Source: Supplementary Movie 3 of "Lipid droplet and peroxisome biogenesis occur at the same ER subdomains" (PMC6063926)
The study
The authors use yeast, cultured mammalian cells and worms to ask where in the endoplasmic reticulum (ER) lipid droplets and peroxisomes form, and whether ER-shaping proteins such as MCTP2 are involved.

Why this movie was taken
It follows peroxisomes over time relative to MCTP2 in live COS7 cells transiently transfected with three fluorescent proteins: YFP-MCTP2 (RHD), the C-terminal, membrane-embedded part of human MCTP2; CFP-SKL, a peroxisome marker; and an mCherry marker. The movie's heading names the latter as LiveDrop-mCherry (nascent and mature lipid droplets), but its description lists Sec61-mCherry (ER); LiveDrop fits the main text, but this is unsure. Colours are not stated; probably YFP green, mCherry red, CFP blue. One small cropped square, about 4 µm wide, sits on a black background. Deconvolved, single plane from stacks of 20 (0.3 µm steps), every 12 s for about 2.5 min, 13 frames. Scale bar 10 µm. No printed clock.

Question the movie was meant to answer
Where are the peroxisome spots relative to the other two markers, and does this change over time?

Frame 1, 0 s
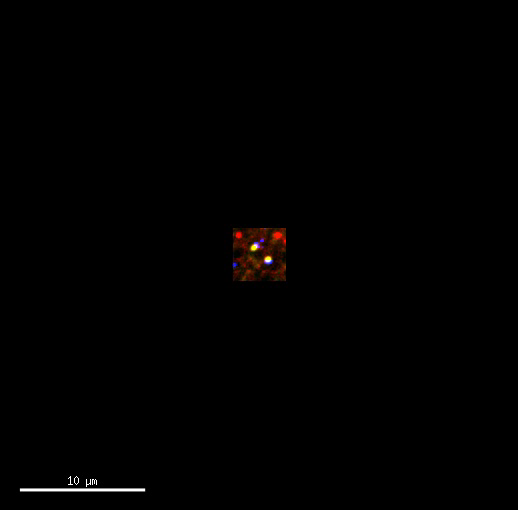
The ER of this COS7 cell appears to concentrate MCTP2's membrane domain and the mCherry marker at two small sites, each with a peroxisome pressed against it. The ER is a continuous membrane network that makes neutral lipids, which bud off as lipid droplets, and it supplies lipids and some membrane proteins to peroxisomes. Peroxisomes import SKL-tagged proteins into their lumen, so CFP-SKL reports import-competent organelles, not the earliest precursors. MCTP2's C-terminal region resembles the reticulon-type domains that curve ER membrane, and the experiment asks whether such domains host both organelles.

Assuming the usual colour assignment, YFP-MCTP2 (RHD) and mCherry coincide in both bright puncta, and CFP-SKL overlaps only one side of each, as expected for neighbouring organelles rather than one mixed compartment, though contact cannot be resolved by light microscopy. A small peroxisome spot lies just beyond one pair, and another at the crop's edge has no MCTP2 punctum beside it. Compact, round mCherry bodies lacking MCTP2 look like lipid droplets, favouring LiveDrop over Sec61; the faint mesh of both markers is probably ER. One frame cannot separate stable association from chance proximity or show that peroxisomes formed here, and overexpression might itself cluster MCTP2.

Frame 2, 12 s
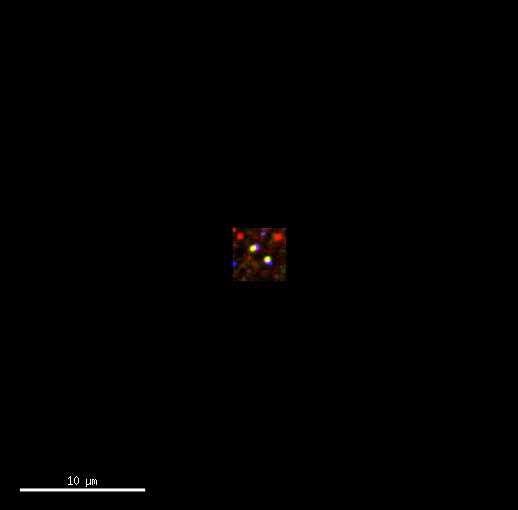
Both larger peroxisomes stay beside their MCTP2 sites while a smaller one probably moves off, so the peroxisome population already behaves in two ways. At each site the CFP-SKL body still overlaps one flank of the MCTP2/mCherry punctum, and the partners shift by only about 0.1–0.2 µm. Both peroxisomes change their bearing on the punctum by roughly 20–30°, the upper one moving round toward the side and the lower one sitting more obliquely. They could be pivoting around flexible attachments, though a small change of focus could look the same.

The small peroxisome near the upper pair now lies about 0.6 µm farther away, if it is the same one. Constrained diffusion or a short motor-driven step on a microtubule could cover that distance in 12 s. It was already separate at 0 s, so this does not show budding from the MCTP2 site. The two droplet-like mCherry bodies also stay nearly in place, so persistence of the pairs could reflect tethering or simply slow local motion. Another mCherry body now shows at a corner of the crop, so such bodies do enter from outside.

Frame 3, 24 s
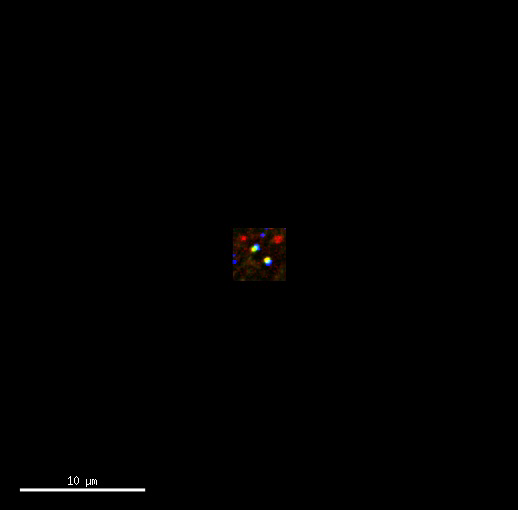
Both larger peroxisomes remain at their MCTP2 sites for a third frame while the mCherry marker weakens across the whole crop. The ER mesh keeps only about half of its initial mCherry signal, so a general loss such as bleaching is already under way, and the upper site has dimmed faster than the lower. CFP-SKL now overlaps YFP-MCTP2 on the peroxisome-facing flank with little mCherry there. MCTP2's domain might reach farther toward the peroxisome than the mCherry-labelled membrane or droplet does, but the puncta were saturated before, and the mCherry offset of about 0.1 µm has the same direction in both pairs, so dimming, motion between channel exposures or imperfect registration could explain it. The lower peroxisome keeps its oblique position and lies slightly closer to its punctum.

The two droplet-like mCherry bodies shift by about 0.2–0.3 µm, more than the paired puncta (about 0.1 µm), which modestly weakens slow local motion as the reason the pairs persist. The small peroxisome near the upper pair does not continue outward but drifts back by about 0.1 µm, favouring confined motion over sustained transport. Peroxisomes at the crop's edges still lack a visible MCTP2 punctum, so the association is not universal.

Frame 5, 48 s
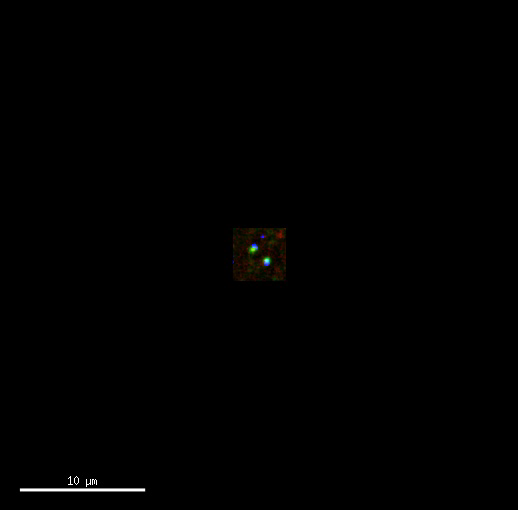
Both larger peroxisomes keep their MCTP2 sites while other bodies around them come and go. The paired MCTP2 puncta move only about 0.1 µm per frame, and their peroxisomes still overlap one flank while reorienting slightly. The small peroxisome remains confined, whereas a brighter one at the crop's edge has almost gone by 48 s, although weaker signal or a change of focus could hide it.

The mCherry bodies cannot be followed safely here. A large, bright one lies at the crop's corner at 36 s, about 0.8 µm from the smaller body seen at 24 s, but it is brighter while all other mCherry is dimming, so it is more likely a different body, perhaps the one seen at that corner at 12 s. By 48 s it too is gone. The second body shifts by about 0.5 µm and dims. Droplet-like bodies thus appear more mobile than the pairs, which favours some form of tethering, but only modestly.

The mCherry share of both MCTP2 puncta falls, leaving YFP-MCTP2 and CFP-SKL dominant. The ER mesh fades to roughly a quarter of its starting level over the same time, so bleaching is the simplest cause; a small droplet leaving one site cannot be excluded. The MCTP2–peroxisome association outlasts strong mCherry signal.

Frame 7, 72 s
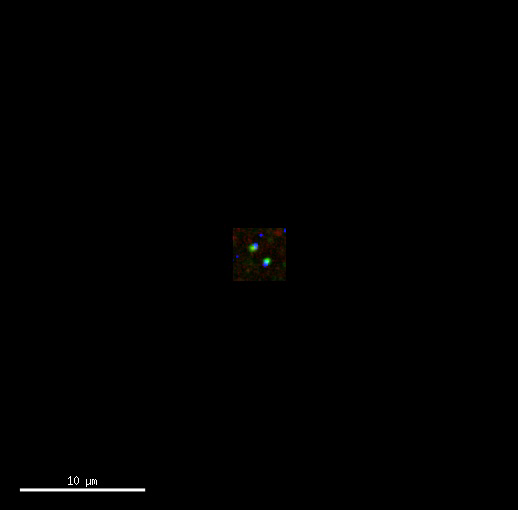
The upper MCTP2 site carries its peroxisome along when it moves, which is the best sign so far that the two are coupled. By 60 s its YFP-MCTP2 punctum has jumped about 0.3 µm, and the CFP-SKL body has moved about 0.25 µm the same way; by 72 s both have moved back most of the way. The lower punctum makes a smaller round trip of about 0.16 µm in the opposite direction, so drift of the whole field cannot explain both. The lower peroxisome follows the outward step but not the return, and so swings to an oblique position beside its punctum, again fitting a flexible attachment. The upper punctum dims at 60 s, so some of its shift may be tilt or movement in depth, and a shared tug from the ER or a microtubule could also move both partners.

A small peroxisome lies inside the crop's edge from 60 s, perhaps one that was at the edge at 24–36 s, and another appears at a corner by 72 s. Both probably moved in from outside the crop or focal plane; neither has an MCTP2 punctum, so nothing here shows one forming from the ER. The small peroxisome above the upper pair drifts only about 0.2 µm per frame.

mCherry stays weak at both sites and in the mesh, with patches at the crop's edges at 60 s, as expected for advanced but incomplete bleaching.

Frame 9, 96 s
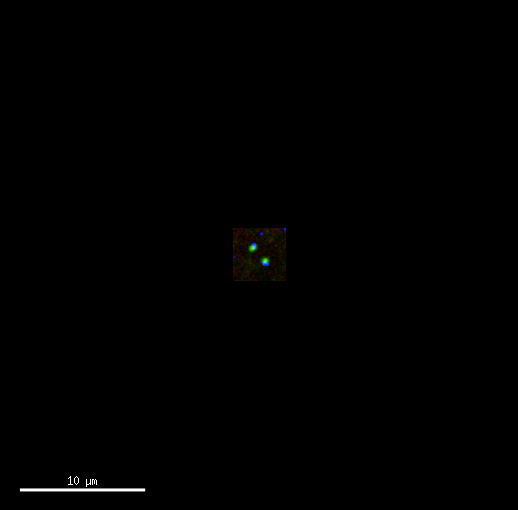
The MCTP2 sites keep their two larger peroxisomes through 96 s, so both associations have now lasted over a minute and a half, even as the peroxisomes keep shifting around them. The YFP-MCTP2 puncta move by 0.1 µm or less. The upper CFP-SKL body extends sideways at 84 s and then settles closer to the top of its punctum, while the lower one overlaps its punctum more and then spreads along its lower flank. The peroxisomes shift in opposite directions relative to their puncta, so uniform channel misregistration cannot explain both movements; flexible tethering could, although each step is close to the resolution limit.

The corner peroxisome is absent at 84 s and back at 96 s, if it is the same one, supporting movement across the crop or focal boundary rather than new formation. Residual mCherry at the upper site and the edge patches also fade, which makes bleaching or focus loss more plausible than selective droplet departure.

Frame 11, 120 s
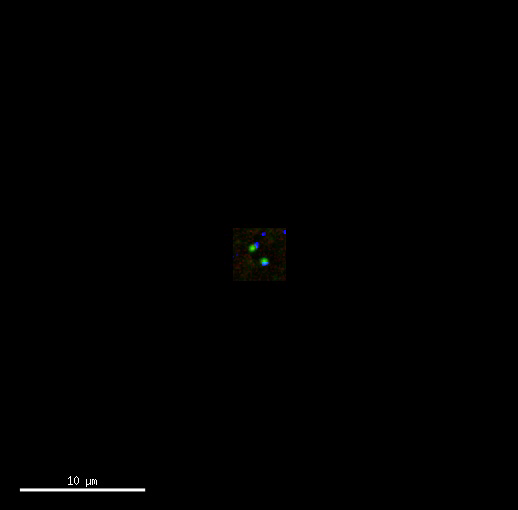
The upper peroxisome loosens its overlap with its MCTP2 site without visibly leaving it, so the association seems to allow a range of separations. It holds its place through 108 s, about 0.2 µm from the punctum's centre, and then slides sideways and outward in a single step, doubling that distance to about 0.4 µm, the widest so far. At 120 s it touches only the edge of a YFP-MCTP2 punctum that has hardly moved. A flexible tether would permit this, but it could also be the start of detachment; a tilt of the pair relative to the focal plane would look similar. The lower peroxisome barely changes, still lying about 0.2 µm along its punctum's lower flank, so the upper shift is local and not an offset of the whole CFP image.

The small peroxisome above drifts by only about 0.2 µm, still confined. A peroxisome at the opposite edge brightens at 108 s and is replaced by two faint specks by 120 s, which fits passage across the focal plane or crop border and is too weak to call fission. Neither MCTP2 site shows appreciable mCherry, so these frames cannot place the peroxisomes relative to droplets.

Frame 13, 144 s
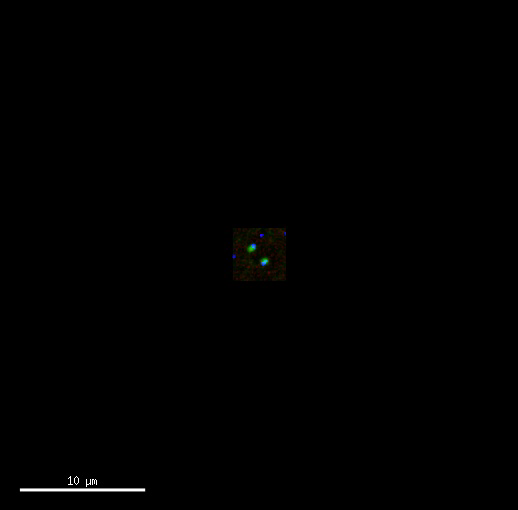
The upper peroxisome returns to its MCTP2 site instead of detaching, so the loosening at 120 s was a reversible excursion, seen in one frame only. By 132 s its CFP-SKL body again overlaps the YFP-MCTP2 punctum, and it stays there at 144 s with the centre-to-centre distance back to about 0.2 µm. The recovery fits a flexible tether, although confinement in a small space or tilt through the focal plane could look the same. The lower peroxisome overlaps most of its punctum at 132 s, with centres only about 0.1 µm apart, then lies obliquely across it. Both associations have thus spanned all 13 frames.

Another peroxisome shows at the crop's border above the upper site at 132 s and is gone by 144 s. It is more than 1 µm from the MCTP2 punctum and cut by the border, so it probably passed by without stopping. The small peroxisome above drifts about 0.2 µm without an MCTP2 partner. The two edge specks give way to one elongated, then compact peroxisome, further weakening fission as their explanation. No peroxisome visibly forms at either MCTP2 site, so the movie supports lasting association rather than demonstrating biogenesis. With mCherry near background, the droplet relationship rests on the early frames.

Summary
The ER of this COS7 cell holds MCTP2's membrane domain in two compact sites, each keeping an import-competent peroxisome at its flank from 0 to 144 s. The sites stay about 1.4 µm apart and end only 0.2–0.3 µm from where they began. Their peroxisomes are less fixed: centres lie mostly 0.1–0.3 µm apart, and the upper one slides out to about 0.4 µm at 120 s, then returns by 132 s. At 60 s the upper site makes a 0.3 µm excursion and its peroxisome goes with it while the lower site moves the other way, so the whole field is not drifting. This suits a flexible ER–peroxisome attachment, though confinement, a shared pull or tilt could mimic it.

Both sites also carry mCherry signal at first. It falls steeply by 48 s and is near background by the end. The ER mesh loses mCherry in step, halving about every half minute, so bleaching probably explains most of the loss. Other small peroxisomes have no MCTP2 punctum, and some come and go at the crop's edges. In other work, ER supplies peroxisomes with lipids and some membrane proteins, but no transfer or birth is visible here.

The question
The movie answers partly. Two larger peroxisomes lie beside and partly overlap YFP-MCTP2 puncta in all 13 frames, except that at 120 s the upper one only touches its punctum. Their orientation and spacing change, but neither pair separates. By contrast, in the paper's companion movie of the same markers, a peroxisome that starts 0.2 µm from its MCTP2 punctum repeatedly moves 0.5–0.9 µm away and leaves by about 120 s, so lasting association is not the only outcome. Smaller peroxisomes here lack a visible MCTP2 punctum, so the association is selective.

The mCherry relationship is clear only early: the peroxisomes touch or overlap the MCTP2/mCherry puncta at 0–24 s, but not the separate mCherry bodies. From 48 s the signal is too weak. The marker's identity is uncertain, but a faint mesh plus round bodies without MCTP2 fits LiveDrop, which labels ER and forming droplets (PMC5035145). The peroxisomes are present from the start, so these frames show lasting proximity, not formation. Two pairs in one small crop cannot establish how common this is.

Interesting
First, the lone peroxisome above the upper pair is also confined: from 12 s it stays within about 0.2 µm of its mean position, wandering no more than the two paired peroxisomes, without an MCTP2 punctum. MCTP2 clusters may therefore be unnecessary for confinement, which weakens the tethering argument. Confidence is moderate, for one organelle. Tracking many peroxisomes with and without MCTP2, including after its depletion or loss of ACBD5, whose silencing increases peroxisome movement (PMC5294785), would test this.

Second, the joint excursion at 60 s is better evidence for coupling than staying put, because a merely confined neighbour need not follow its site. Confidence is low to moderate: it is one event, the upper punctum dimmed then, and the lower peroxisome followed its site out but not back. Faster three-dimensional imaging, with and without nocodazole, could show whether peroxisomes follow MCTP2 sites or both ride on a common track.

Third, YFP-MCTP2 stays clustered after mCherry fades. This cannot show that clusters persist without a droplet, because the mesh fades too. A photostable droplet dye, blocked triglyceride synthesis and endogenously tagged MCTP2 would separate droplet loss from bleaching and overexpression clustering.

